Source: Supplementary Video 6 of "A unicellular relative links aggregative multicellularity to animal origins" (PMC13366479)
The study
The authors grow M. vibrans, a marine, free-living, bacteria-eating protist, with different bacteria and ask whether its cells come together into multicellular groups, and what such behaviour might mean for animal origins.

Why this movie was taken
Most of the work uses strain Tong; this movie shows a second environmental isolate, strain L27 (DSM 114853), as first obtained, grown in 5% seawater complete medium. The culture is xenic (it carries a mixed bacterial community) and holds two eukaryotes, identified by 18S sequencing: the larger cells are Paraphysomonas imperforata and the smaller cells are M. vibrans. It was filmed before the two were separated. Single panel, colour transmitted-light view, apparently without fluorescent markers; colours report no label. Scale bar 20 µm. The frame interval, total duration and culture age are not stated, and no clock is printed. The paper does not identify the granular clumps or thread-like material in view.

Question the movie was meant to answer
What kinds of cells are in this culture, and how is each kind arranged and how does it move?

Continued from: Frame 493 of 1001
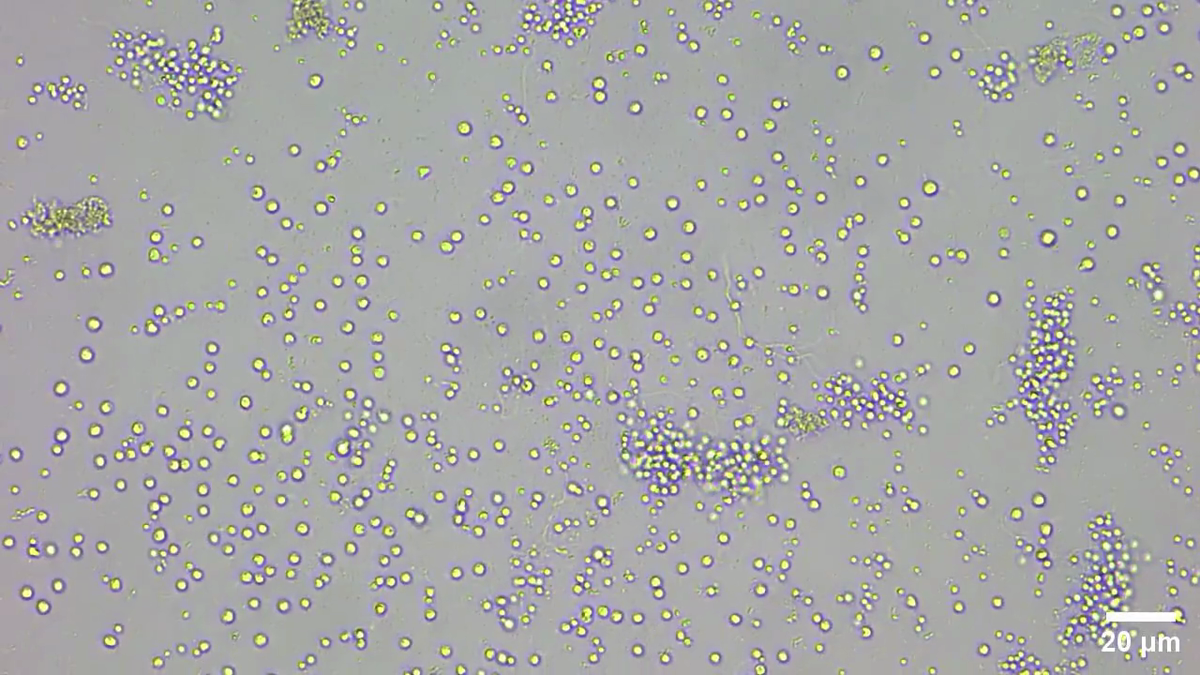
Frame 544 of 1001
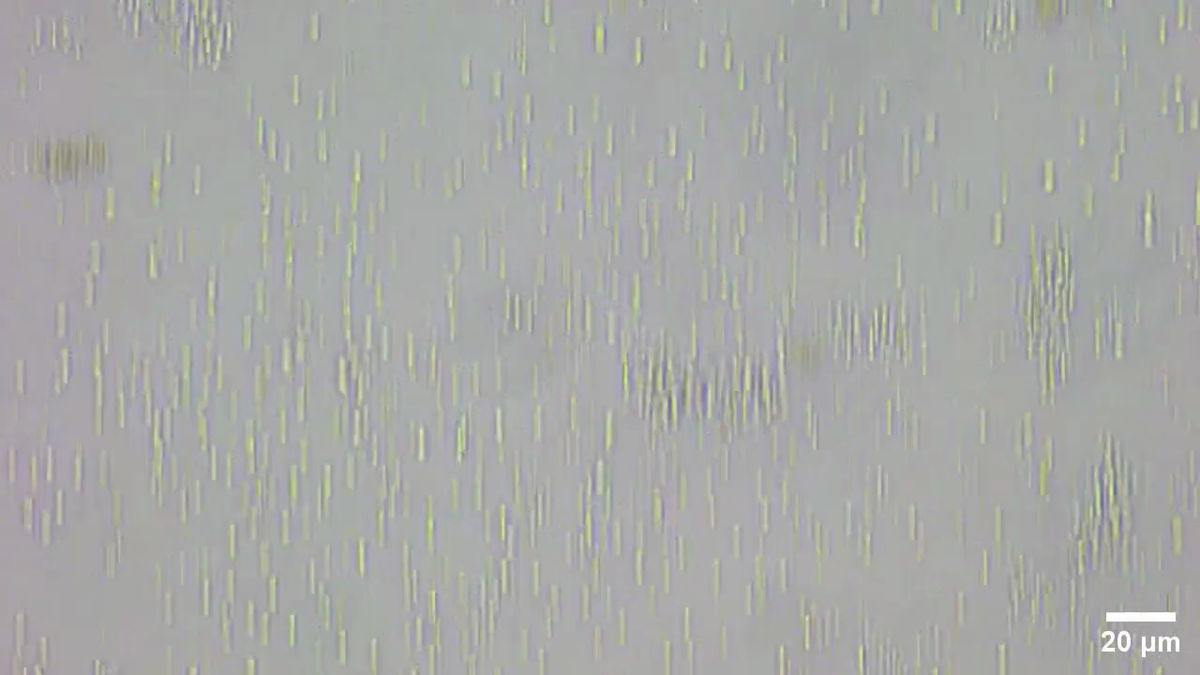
The larger, probable *Paraphysomonas* cells keep their spacing but rock in place, while grouped small cells do not. With the field steady from frame 493 to 515, isolated larger cells wander about 0.26 µm around their resting points, some by over a micrometre, whereas small, probable *M. vibrans* cells in groups stay within about 0.04 µm and isolated small cells within about 0.06 µm. The larger cells therefore seem tethered and active, perhaps by a stalk and beating flagella; grouped cells are held firmly by neighbours, matrix or the bottom.

Two free cells cross the field. One swims about 31 µm through the dense cells between frames 509 and 521, another about 39 µm past a group and clump between frames 531 and 541. They head in different directions past stationary neighbours, so a current cannot explain them. No group gains or loses a visible member.

Around frame 519, focus rises to the bottom and bacteria-sized specks sharpen. Small scattered cells darken while most cells in the central group stay bright, extending the evidence for heaping. Larger single cells also stay bright, as their greater height would produce. The branching thread fades at the same time, which says little about its height; it keeps its course without swaying and shows no pull on nearby cells.

The final streaks are motion blur as the field moves about 17 µm.

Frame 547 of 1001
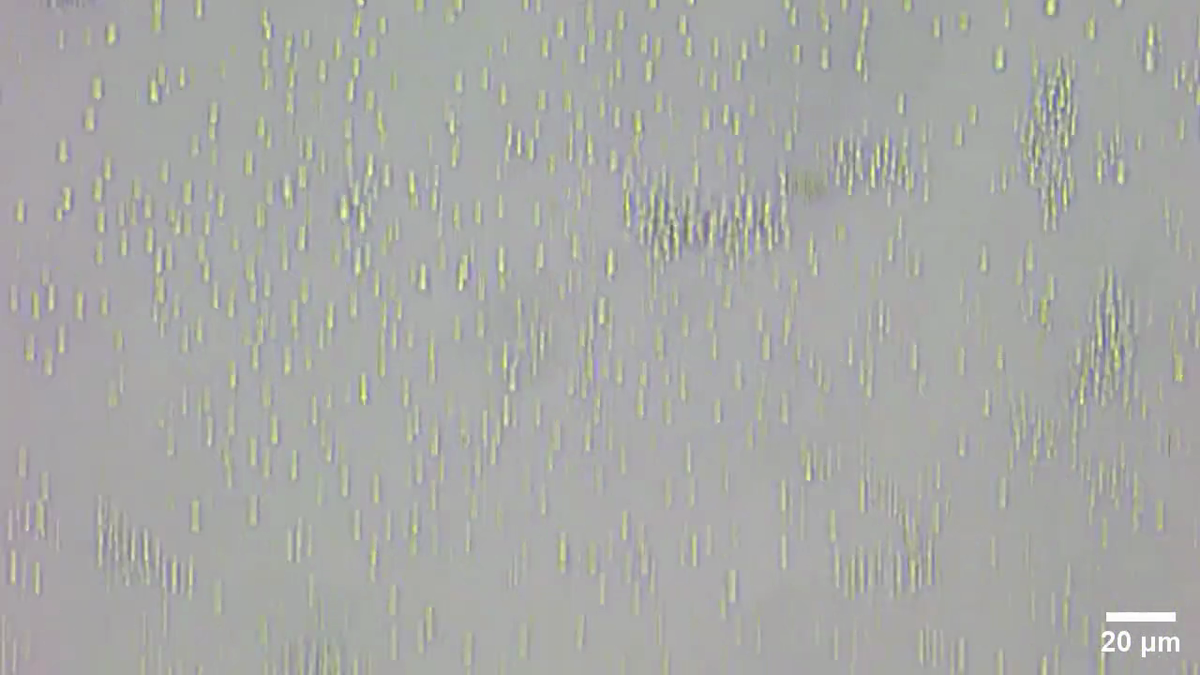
Neither species visibly rearranges in this short interval. The groups of small, probable *M. vibrans* cells keep their outlines and spacing as the field travels about another 48 µm. The elongated group, the smaller group beside it and the granular clump between them all reappear in the same layout. The parallel stretching of every cell is motion blur, so vibration, swimming and true cell shape cannot be judged.

The newly visible ground holds at least two more groups, with part of another at the field edge, while single cells, including the larger, probable *Paraphysomonas*, look sparser there than in the dense area just passed. Small cells therefore group on both crowded and open ground, which weakly supports grouping as a property of *M. vibrans* itself, through adhesion or retained daughters, rather than a result of crowding by the other species. Blur makes the size-based identification less certain here, and no group is seen forming.

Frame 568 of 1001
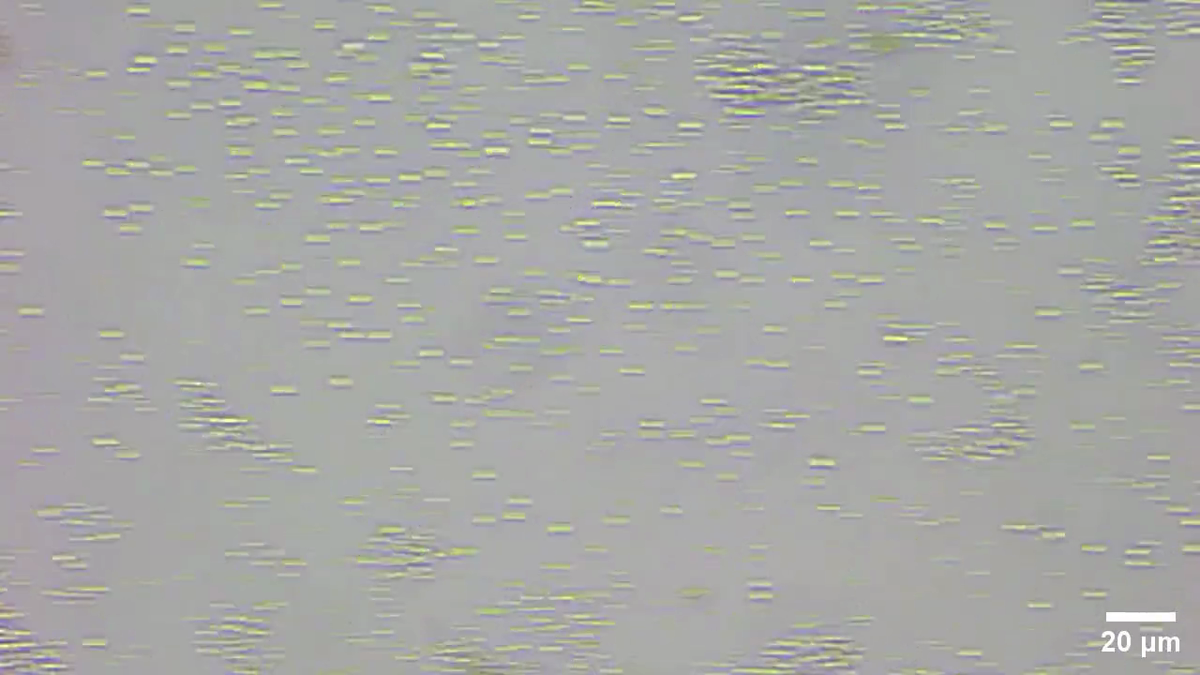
Both species hold their places while the field is nearly still between frames 551 and 565: the small, probable *M. vibrans* cells keep the same group outlines, and the larger, probable *Paraphysomonas* cells keep their spacing. This sharper view firms up the identification made through blur, with at least seven groups, some curved or tailed, on ground where larger cells thin out.

Brief focus toward the bottom at frame 557 separates kinds of grouping. Compact groups mostly stay bright, as heaped cells do, whereas many cells in a looser patch nearby darken like isolated small cells and so probably lie in a single layer. Loose patches might be early groups that pile up as cells divide or gather, or groups coming apart; neither is seen. About three-quarters of the isolated larger cells also stay bright, against about a quarter of the isolated small ones. Their greater size is enough to explain this, so it does not show that they are raised off the bottom.

The final streaks are motion blur as the field moves about 20 µm.

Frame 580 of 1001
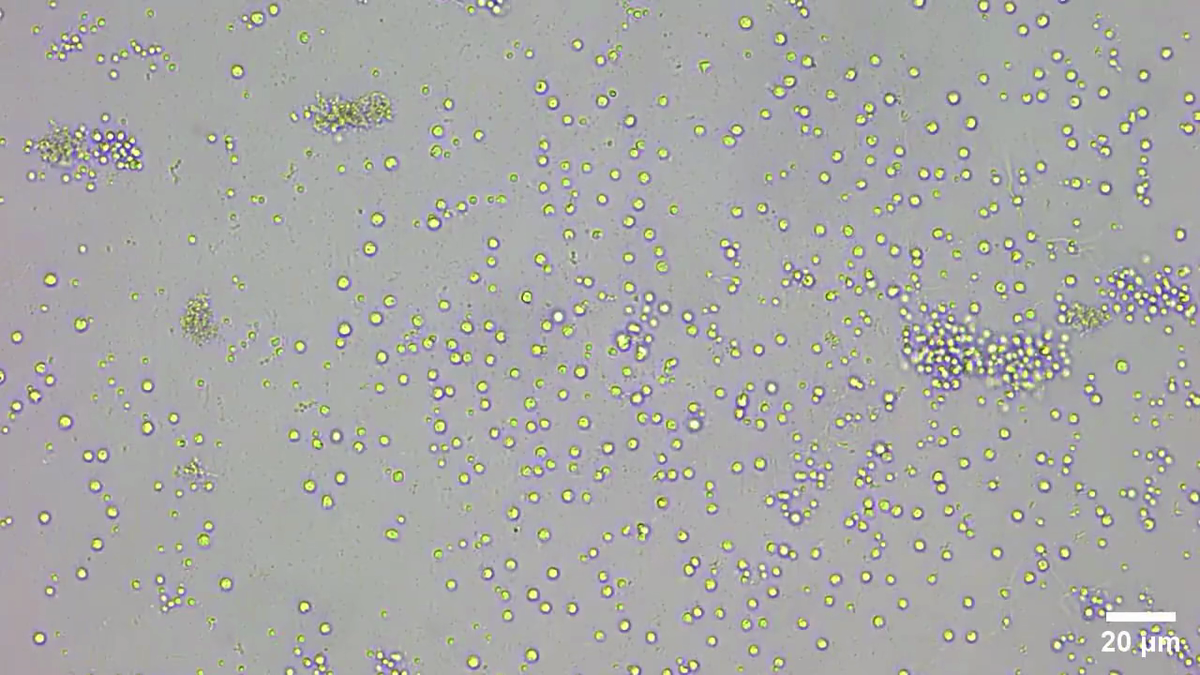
Neither species visibly rearranges as the field travels about 60 µm, then about 80 µm at right angles, back toward the dense ground. The elongated group, its smaller neighbour and the granular clump between them reappear in the layout last described through blur. These small, probable *M. vibrans* cells have therefore kept their company across a departure and return, which fits adhesion, though attachment to the bottom would do the same. Pale, blurred cells along the group's edge again suggest stacking.

A few brighter, larger-looking cells among the scattered probable *Paraphysomonas* keep their positions between frames 572 and 580. If they are raised off the bottom, they are more likely resting or tethered than swimming.

Granular clumps again differ in their company: one merges with a packed group of perhaps twenty small cells, one about 25 µm long has only a few at its end, and another is nearly bare. Clumps may favour grouping locally, but do not determine it.

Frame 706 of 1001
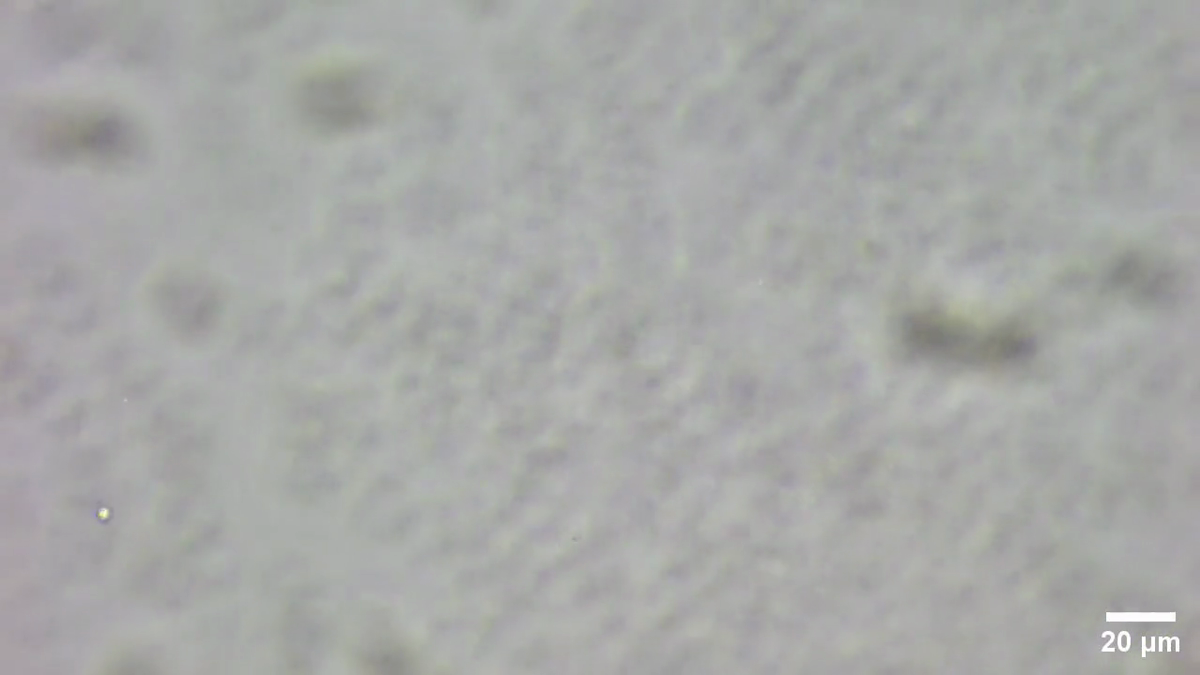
Most cells stay settled, but a few move, and the water above proves to hold at least one swimmer. While the bottom remains in view through frame 664, the small, probable *M. vibrans* cells keep their group outlines and most larger, probable *Paraphysomonas* cells keep their spacing. Among the larger cells, one pale, raised cell drifts to touch one neighbour, then from about frame 615 shifts some 7 µm past others; near a granular clump, a smaller pale body glides about 14 µm and slows to a halt. A brief rise in focus around frame 643 darkens many isolated small cells while grouped ones stay bright, again as heaps would.

By frame 685 focus has left the bottom, rising well into the water. Groups and clumps blur into shadows and single cells into faint mottling, so this is not cell loss. No group comes into focus at this height: the heaps are low and bottom-bound, and no floating clusters appear here. One body about 3–4 µm across swims through this layer, curving about 36 µm from its start between frames 689 and 705 and changing between dark and bright as its height shifts. Its pace, roughly 4–5 µm every two frames or more, is far faster than the drifting body's. It is probably a *Paraphysomonas*, but no flagella are resolved.

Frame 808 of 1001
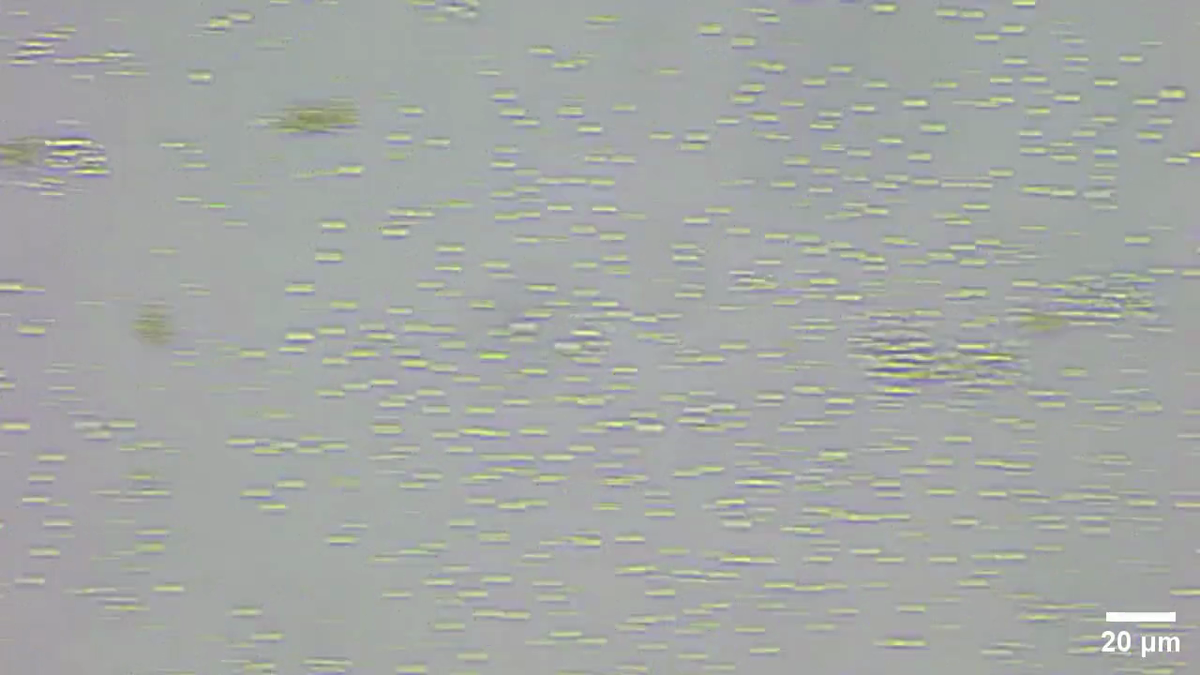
The groups keep their arrangement while focus returns to the bottom, but the larger, probable *Paraphysomonas* cells do not all stay put. Around frame 777 one leaves its resting place, passes over a neighbour and travels about 14 µm by frame 793. It grows paler as it goes, so it has probably lifted off. Nearby a smaller pale body wanders several micrometres. This detachment ties the resting and moving larger cells together: the same cell can do both. Most others keep their spacing but rock by about 0.2 µm, while grouped small, probable *M. vibrans* cells stay within about 0.03 µm.

This focal sweep also gives a clear test of heaping. Focus comes down from the water. Near frame 740 nearly all cells are dark, grouped ones least so; by frame 751 grouped cells are turning bright while isolated small cells are still dark, and those brighten only by about frame 761. Small cells of one kind therefore lie higher in groups than alone, as heaps require. Isolated larger cells brighten almost with the groups, as their greater height would produce. The elongated group, its neighbour and the granular clump between them reappear intact.

The final streaks are motion blur as the field moves about 10 µm.

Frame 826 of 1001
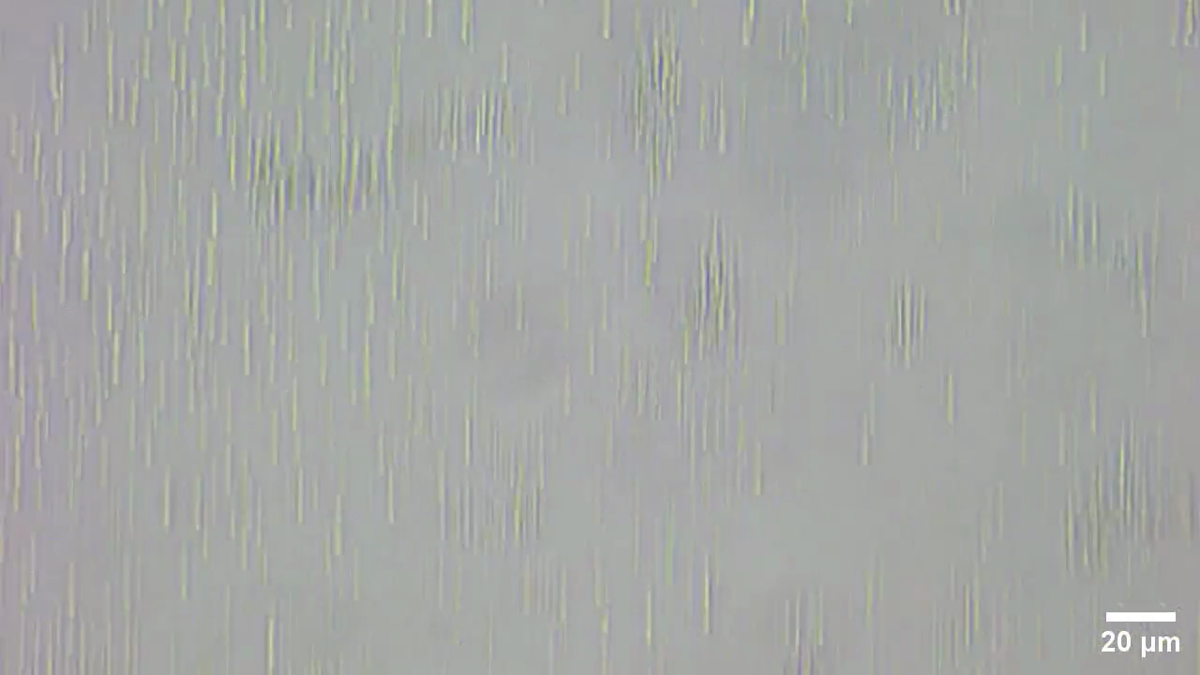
Both species stay settled. While the field is still and sharp between frames 814 and 823, after moving about 180 µm, no followed cell shifts by even its own width. The larger, probable *Paraphysomonas* cells rock by about 0.16 µm, but the small, probable *M. vibrans* cells, single or grouped, stay within about 0.04 µm, near the measuring limit. Visible vibration of the small cells is therefore unlikely here, though very fine or very fast trembling could be missed.

This view shows dense and sparse ground side by side. The larger cells crowd one side but stay mostly single, while small cells form compact, elongated and loose groups on both. This supports grouping as a property of the small cells, through adhesion or retained daughters, although local food or surface differences remain possible. The elongated group, its neighbour and the clump between them again keep their layout, and pale, blurred cells edge the group as expected of stacking. A branching thread beside it stays still without visibly linking cells.

The final streaks are motion blur as the field moves about 50 µm.

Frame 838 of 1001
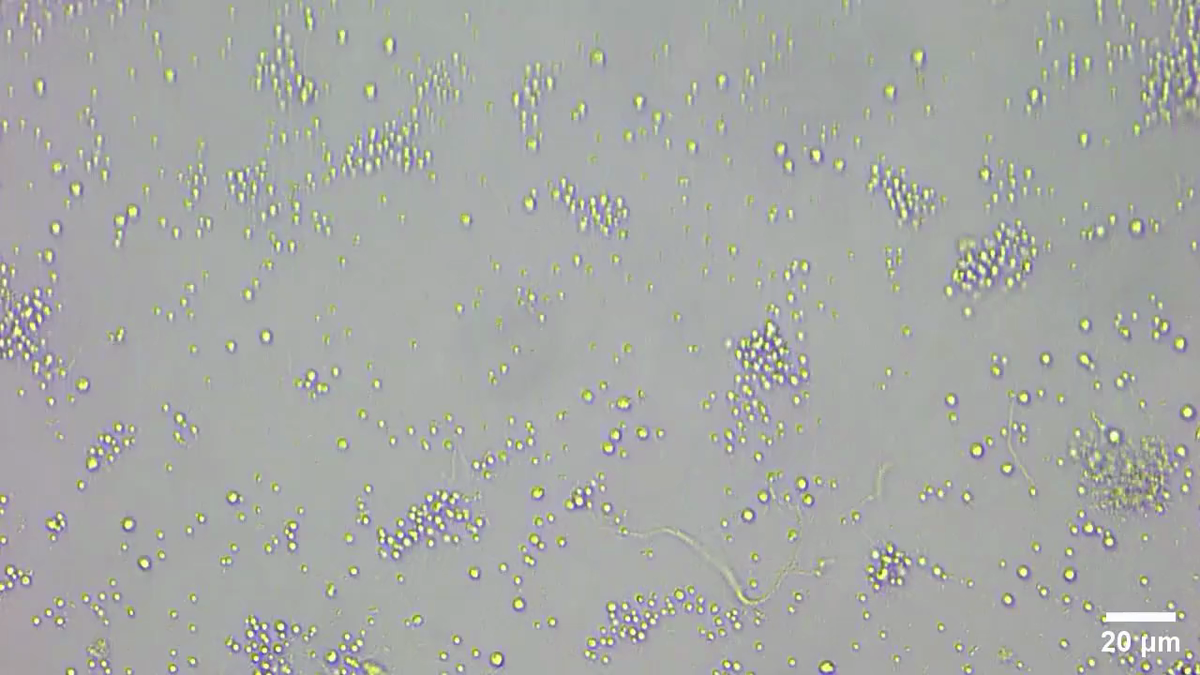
Both species stay settled, and what this interval adds is how little the small, probable *M. vibrans* cells follow the threads. The groups hold their outlines between frames 828 and 832, and after the field moves about 150 µm, those from its former edge reappear in the same layout. The teardrop outlines of the upper cells are an image artefact, not a shape change.

On the newly visible ground, the thickest thread so far runs about 45 µm from a few small cells to one end of a curved group, then bends onward. Cells touch or lie near it at those places, but most of its length is bare. If threads were generally sticky to these cells, more should line it, so it looks more like an incidental filament or matrix strand than a scaffold, though it could still snag some cells.

A granular clump nearby has few small cells around it, while compact groups lie well away from it. Adhesion between cells or retained daughters therefore remain the likelier explanations, but neither is seen happening.

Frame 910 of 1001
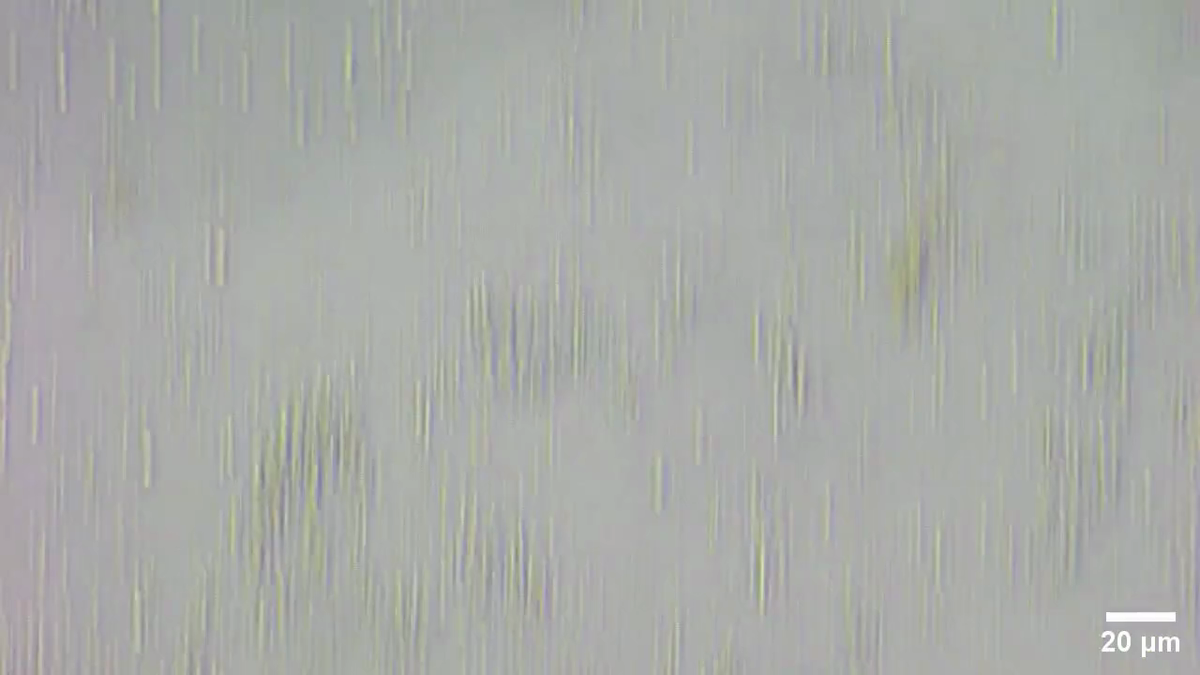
Both species stay settled, and the heaps hold even their out-of-focus members in place. With the field still between frames 850 and 874, the small, probable *M. vibrans* cells keep the same neighbours and the larger, probable *Paraphysomonas* cells keep their spacing. In one compact group about 25 µm long, the pale, blurred cells at the edge stay put with their sharp neighbours. They are therefore probably held in the heap, by one another or by shared matrix, rather than drifting past, although cells simply resting on others would look the same. Bacteria-sized specks dot the open ground around these groups, so potential food is again available to ungrouped cells.

The view reached by frame 886 has fewer compact groups, more loose clusters and many single cells, with larger cells mostly spaced apart. A broad, unidentified loop borders one packed group at the field edge.

The final streaks are motion blur, so swimming, vibration and group integrity cannot be judged there.

